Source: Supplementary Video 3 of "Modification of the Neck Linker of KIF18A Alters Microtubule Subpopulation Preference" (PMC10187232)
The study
The authors ask how a phosphorylation site, serine 357 in the neck-linker of the mitotic kinesin KIF18A, affects the motor. They express GFP-tagged wild-type, S357A (cannot be phosphorylated) or S357D (mimics phosphorylation) KIF18A in human cells depleted of their own KIF18A by siRNA.

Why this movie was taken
It is one of three matching movies (wild-type, S357A, S357D) of cells given the microtubule-stabilising drug paclitaxel (taxol). This one is a live RPE1 cell expressing S357D, about 24 hours after siRNA and doxycycline induction; 10 µM paclitaxel was added immediately before imaging (the main text says low doses). Single greyscale panel, taken to be GFP-KIF18A fluorescence (brighter means more motor); no other marker is stated. 11 frames; no clock or scale bar is visible in the two frames checked, and the frame interval and scale are not stated.

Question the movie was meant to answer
Where is the S357D motor in the mitotic cell, and does its distribution change over time after paclitaxel is added?

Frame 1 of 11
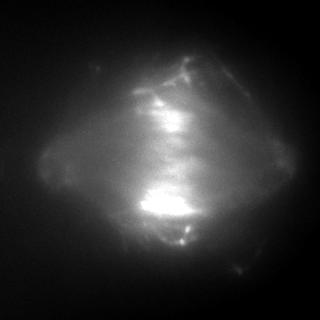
KIF18A is a plus-end-directed kinesin that walks along spindle microtubules from the poles toward the cell equator. Wild-type motor is known to concentrate near the plus ends of kinetochore microtubules, where it suppresses their growth and damps chromosome oscillations, helping chromosomes align. The neck-linker joins each motor head to the rest of the molecule and influences how it steps and passes obstacles, so a permanent negative charge at S357 could alter which microtubules the motor follows or where it stops. Paclitaxel binds the microtubule lattice and suppresses plus-end dynamics, so it tests whether the motor's location depends on those dynamics.

Just after drug addition, the S357D motor is already strongly polarised to the equator of what appears to be a bipolar spindle. It concentrates in two unequal masses at opposite edges of the equatorial zone, with weaker signal between them and little toward the presumed poles. Motor has therefore probably reached plus ends, perhaps mainly on peripheral microtubules rather than at evenly distributed kinetochores. Thin strands and puncta beyond both masses suggest motor on outlying microtubules near the cortex. Without chromosome or tubulin markers, metaphase and early anaphase cannot be separated; the diffuse haze includes soluble and out-of-focus motor.

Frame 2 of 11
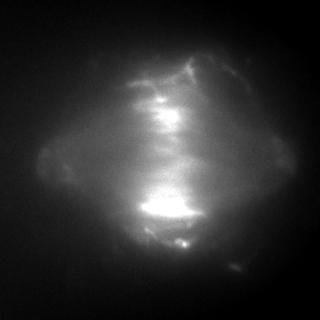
The S357D motor stays held at the spindle equator over this first interval. Both dense masses keep their positions and their inequality, and no signal builds toward the presumed poles, so any paclitaxel effect on the main pool is not yet visible. The brightest parts are saturated, however, so modest gains or losses there would be hidden.

The motor outside the masses is more mobile. Beyond the larger mass, two separate puncta have given way to one compact cluster close to the cortex, and a short strand now shows beside it. Beyond the smaller mass, the branched strands have shifted and changed shape, while the thin line near the cell edge now looks more bowed. This is probably motor on flexible peripheral microtubules that bend, slide or gather their ends together, although movement through the focal plane could look similar. With only two time points, this remodelling cannot be attributed to the drug.

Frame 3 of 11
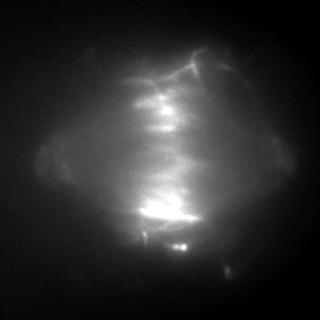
The S357D motor stays at the equator, but its two masses now resolve into bundles. The smaller one has split into several short bars, most of them lying along the pole-to-pole axis. The larger one has lost some of its saturated interior, leaving a sharp, dense bar on its cortical side. This suggests motor spread along the ends of microtubule bundles, perhaps where fibres from the two half-spindles overlap, rather than in discrete kinetochore spots. The loss of glare could be real motor redistribution, bleaching or a small focal shift. The presumed poles remain dim and the cell has not elongated, so neither poleward relocation nor spindle elongation is evident.

The outlying motor keeps remodelling: the forked strand beyond the smaller mass is sharper and longer, and the short strand and the far spot beyond the larger mass have swung to new angles, consistent with pivoting or bending microtubules. The cluster there resolves into two touching puncta, so its earlier merging was probably incomplete.

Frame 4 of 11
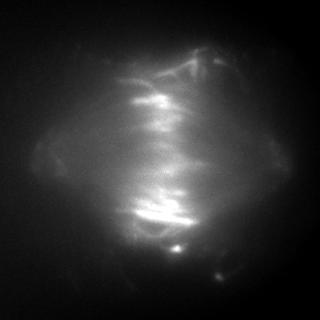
The S357D motor remains at the equator, and the larger mass now resolves further into several nearly parallel, slanted bars beside the dense cortical one. This strengthens the view that motor coats lengths of bundled microtubules rather than only discrete kinetochore tips. Paclitaxel is known to promote bundling, but clearing glare may simply be revealing bundles already present. In the smaller mass, the brightest inner spot fades and a wedge-shaped bar strengthens on the cortical side. The bar nearer the cell centre blurs into a diffuse patch at the same place, so the two groups of motor still lie apart.

Beyond the larger mass, a faint strand now bows cortically from beneath the dense bar, probably a buckled microtubule bundle held near both ends, although it could have come into focus. The nearby short strand is no longer distinct, and the paired puncta again look like one spot. The forked strand persists with a reshaped tip. The equatorial bars and both presumed poles shift together by a small amount along the spindle axis, as expected if the whole spindle or cell moves. Motor still does not build up at the presumed poles, and their separation is essentially unchanged.

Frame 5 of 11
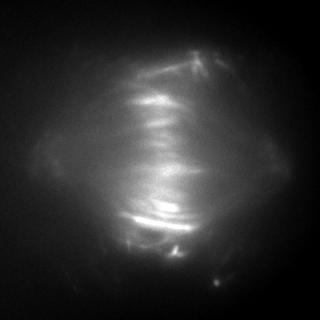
The S357D motor still holds the equator, now as a ladder of separate bars lying roughly along the pole-to-pole axis. In the smaller mass, a narrow bar sharpens where the diffuse patch lay, and the weak central zone also resolves into streaks; focus or bundle movement could explain both changes. This pattern suits motor coating discrete microtubule bundles, possibly antiparallel overlaps, where KIF18A is known to bind in other human cells (PMC7924949), though lone GFP cannot exclude paired kinetochore fibres.

In the larger mass, the interior thins to one compact bar with fainter strands beside it. The dense outer bar is slimmer, slightly bowed and a little closer to the cortex. The buckled strand, cluster and far spot move cortically too, while the smaller mass stays put, so this side probably bulged outward rather than the cell drifting. The cluster opens into a small splayed figure, and the opposite forked strand straightens, consistent with flexible bundles pivoting about shared ends. The presumed poles remain dim and equally far apart.

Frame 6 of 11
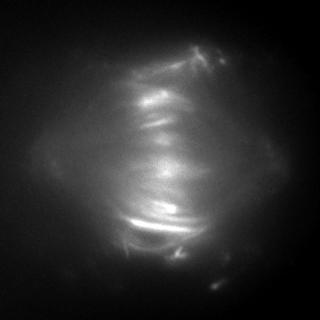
The S357D motor still occupies the equatorial ladder of bundles, which bend and tilt while the outermost ones on both sides move slightly toward the cortex. Beyond the dense cortical bar of the larger mass, the buckled strand now reads as a nearly continuous arc that curves back to meet one end of the bar. This strengthens the idea of a motor-coated bundle bowed outward while held near both ends. Compression between the half-spindles, or taxol-stabilised polymer too long for its space, could produce that shape, but neither force is visible here.

In the smaller mass, the outer bar has tilted and edged cortically, as has the dense bar opposite, so the motor-bearing equator widens a little from both sides. The narrow bar is sharper and steeper but has not moved, whereas the central streak has blurred, so focus probably contributes. The forked strand also reaches slightly further cortically. The outlying cluster and far spot again change shape, consistent with pivoting bundles. Motor has not built up at the presumed poles, and their separation is unchanged.

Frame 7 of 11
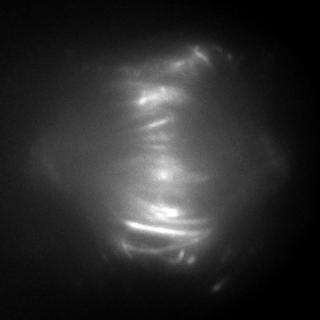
The S357D motor stays on the equatorial bundles, which are spreading slightly apart toward the cortex. In the larger mass, the compact inner bar, its neighbouring strands and the dense outer bar have all shifted outward without an obvious change in the dense bar's tilt, while the smaller mass's outer bar edges the opposite way and its narrow bar grows steeper. With the presumed poles still dim and equally far apart, this suggests modest equatorial widening without elongation. Bundles splaying under compression could cause it, as could cell flattening.

The buckled strand is sharper and bends more abruptly at its outermost point. This bend probably reflects a stiff bundle under load, though better focus contributes. The cluster beside it has separated into two short rods, so its members are probably distinct microtubule ends or fragments; my earlier idea of pivoting about a shared end looks too strong. The strand beyond the smaller mass now appears interrupted, through either motor loss or part of it leaving focus. The central patch has resolved into fine streaks, again fitting motor along bundles.

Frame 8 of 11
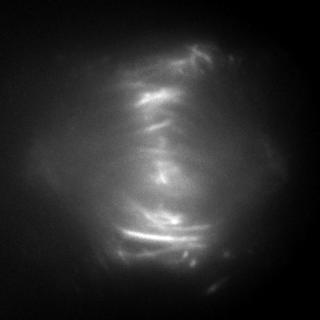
The S357D motor stays on the equatorial bundles, which continue to spread on one side only. In the larger mass, both the inner bundles and the dense bar move cortically, whereas the smaller mass's outer bar holds position. Its narrow neighbour shifts slightly inward, but both presumed poles shift about as far in that direction, so this smaller movement is probably the whole cell's. The dense bar moves more than twice as far, so it is probably displaced individually as well. The larger mass's inner bar opens into a wedge of strands converging on a bright spot, perhaps motor concentrated where bundle ends meet. Near the spindle's centre, the diffuse patch sharpens into a small cross, so some motor-decorated elements now lie across the spindle axis.

The buckled strand has straightened along much of its length, and the dense bar has moved closer to it. One end now lies separate from the bar, so my reading of an arc joined to the bar there was probably an overlap in projection. Relaxation or focal change could explain the straightening. The opposite strand is continuous and branched again, making motor loss an unlikely cause of its earlier gap. Motor still does not accumulate at the presumed poles.

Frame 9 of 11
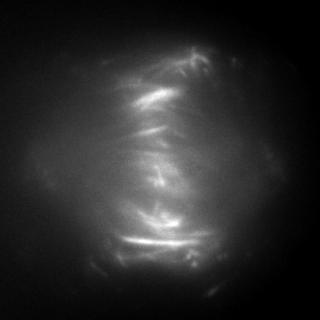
The S357D motor stays on the equatorial bundles, whose spread continues while the whole cell shifts slightly. The dense bar moves further cortically, more at one end, so it lies more nearly parallel to the pole-to-pole axis. The fainter strand beyond barely moves, so the gap between them narrows until one end merges with the bar in projection. That strand has also dimmed, through focus or motor loss. The smaller mass's narrow bar moves inward for a second interval, but both presumed poles and the far spot shift about as far the same way, so this is probably drift. The broad outer bar stays and tilts more steeply, and the dense bar outruns the drift, so these two are probably still being pushed apart; sliding, bending or uneven cortical pressure could drive it.

In the larger mass, the converging spot has spread into a short bar within a V of strands, weakening my suggestion of motor concentrated at a meeting point. The central cross has become a short strand lying mostly across the spindle axis. The opposite forked strand now ends in several short prongs, probably a splayed group of microtubule ends carrying motor. The presumed poles remain dim, with no evident change in separation, so there is still no sign of poleward relocation.

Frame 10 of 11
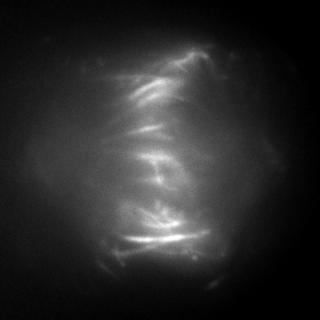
The S357D motor remains on the equatorial bundles, which separate and rearrange without carrying motor poleward. The smaller mass's broad outer bar opens into two parallel bars, so it probably held at least two motor-coated bundles that were overlapping or blurred together. This pair, the narrow bar, the dense bar, the far spot and both presumed poles all shift toward the smaller mass's side by differing amounts, so much of this movement is probably a shift of the whole cell. It undoes most of the drift of the last two intervals. The outer pair moves farther than the dense bar, so the equatorial spread has not reversed.

The dense bar of the larger mass swings inward mainly at one end, where it now runs continuously into a strand that lay beside it, forming a long, shallow curve. This unequal movement is rotation or bending on top of the drift. Centrally, a distinct bar joins a spot through the strand lying across the spindle axis, again showing that not every motor-decorated element follows that axis. Sharper focus probably contributes to these details.

The forked strand loses its prongs and becomes a smoother hook, by regathering or leaving focus. The presumed poles stay dim and similarly spaced.

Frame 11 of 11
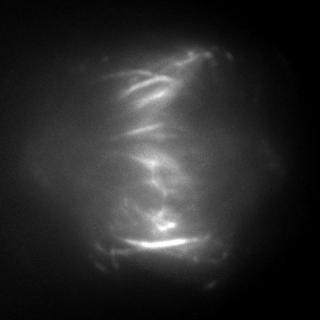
The S357D motor ends the movie still on the equatorial bundles, which keep bending and regrouping. The dense bar shifts cortically again and bows outward at its middle, becoming thicker and brighter there. This fits bundles gathering or more motor binding, though focus or overlap could also brighten it. Beside it, the V of strands contracts to a compact bright patch, as if motor-coated ends had drawn together or their outer lengths had left focus.

The paired bars of the smaller mass are now clearly separate, and a thin strand beyond them arches more strongly, again suggesting flexible bundles. The central cross-axis strand lengthens into a zigzag toward the larger mass. It may be a row of neighbouring motor-bearing ends rather than one microtubule.

Over all 11 frames, the presumed poles stay similarly spaced, and the faint motor-bearing spots and rims there lose roughly half their contrast, through loss of motor, bleaching or focus. S357D therefore remains equatorial after paclitaxel while its local pattern changes; from this cell alone, neither the mutation nor the drug can be assigned as the cause.

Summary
KIF18A walks toward microtubule plus ends, so its position reports both where the motor travels and where it lingers. The file gives no interval, so times are frame numbers. From frame 1, just after paclitaxel, S357D motor already occupied the equator in two unequal masses, leaving the presumed poles dim. Through frames 3–6 the masses resolved into bars lying mostly along the pole-to-pole axis, fitting motor along bundled microtubules, although less glare or better focus helped reveal them. In frames 5–9 the bars tilted, bowed and spread apart. By frames 10–11 the smaller mass's outer bar was two parallel bars, and a central cross first seen in frame 8 had become a zigzag across the axis.

The outer bundles moved clearly apart, mostly because the dense bar shifted cortically by about a tenth of the pole-to-pole distance (frames 3–11). Small back-and-forth shifts of the whole cell across the spindle axis (frames 7–10) and a slow drift along it account for other movements. The pole tips stayed similarly spaced, within about 5%, and their faint motor signal lost roughly half its contrast. Splaying or buckling of paclitaxel-stabilised bundles could explain the widening, but drug effect, normal mitotic progress and cell flattening are not separated.

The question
S357D motor stays at the spindle equator in every frame, mainly in bars that are brightest toward the spindle's periphery, with smaller amounts on outlying strands and puncta (frames 1, 4, 6, 9 and 11). It does not build up at the presumed poles. Its local distribution does change: compact masses in frame 1 become separate, more widely spaced bars by frame 11. The matching wild-type and S357A cells differ from the first frame, with prominent motor at the poles and discrete equatorial puncta. In both, brighter equatorial clusters appear later, most strongly with S357A. The S357D cell shows no comparable change from a polar to an equatorial pattern; it begins equatorial. One cell per motor cannot establish that the mutation is the cause.

Similar equatorial bars and curved outlying strands appear in the S357D movie without paclitaxel (Supplementary Video 7), so the drug is not needed for that pattern. Whether it drives the later rearrangement is unknown. Kinetochore and non-kinetochore microtubules cannot be distinguished without further markers, nor can the mitotic stage. Saturation, bleaching and focus prevent a reliable measure of motor amount.

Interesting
1. The motor-bearing equator widens without clear spindle elongation (frames 1–11). The motor-bearing zone also widens in the wild-type and S357A cells, so widening is not peculiar to S357D; in the wild-type cell the poles draw together, whereas here they do not. Bundles may be splaying under load or the cell may be flattening. I am fairly sure of the widening, unsure of its cause. Three-dimensional imaging with tubulin and membrane markers, with and without drug, would separate these.

2. Motor covers long bars that bow, and the resolved part of the dense cortical bar grows from about a quarter to just under a third of the pole-to-pole distance between frames 4 and 6, then changes little. Motor may bind along overlaps or stabilised lattice rather than only at plus ends; KIF18A is known to bind bridging fibres in other human cells (PMC7924949). The extended shape is clear; the lengthening is less certain because of early saturation. Unsaturated imaging with markers for kinetochores, PRC1 and plus ends would test this.

3. Short rods and spots beyond the larger mass are clearest in frames 8–11, although faint ones are already visible in frames 4–5. They could be newly assembled microtubules carrying motor, or older ones coming into focus. I have low to moderate confidence that their number rises. Z-stacks of labelled tubulin and motor, comparing drug with vehicle, would show whether it does.

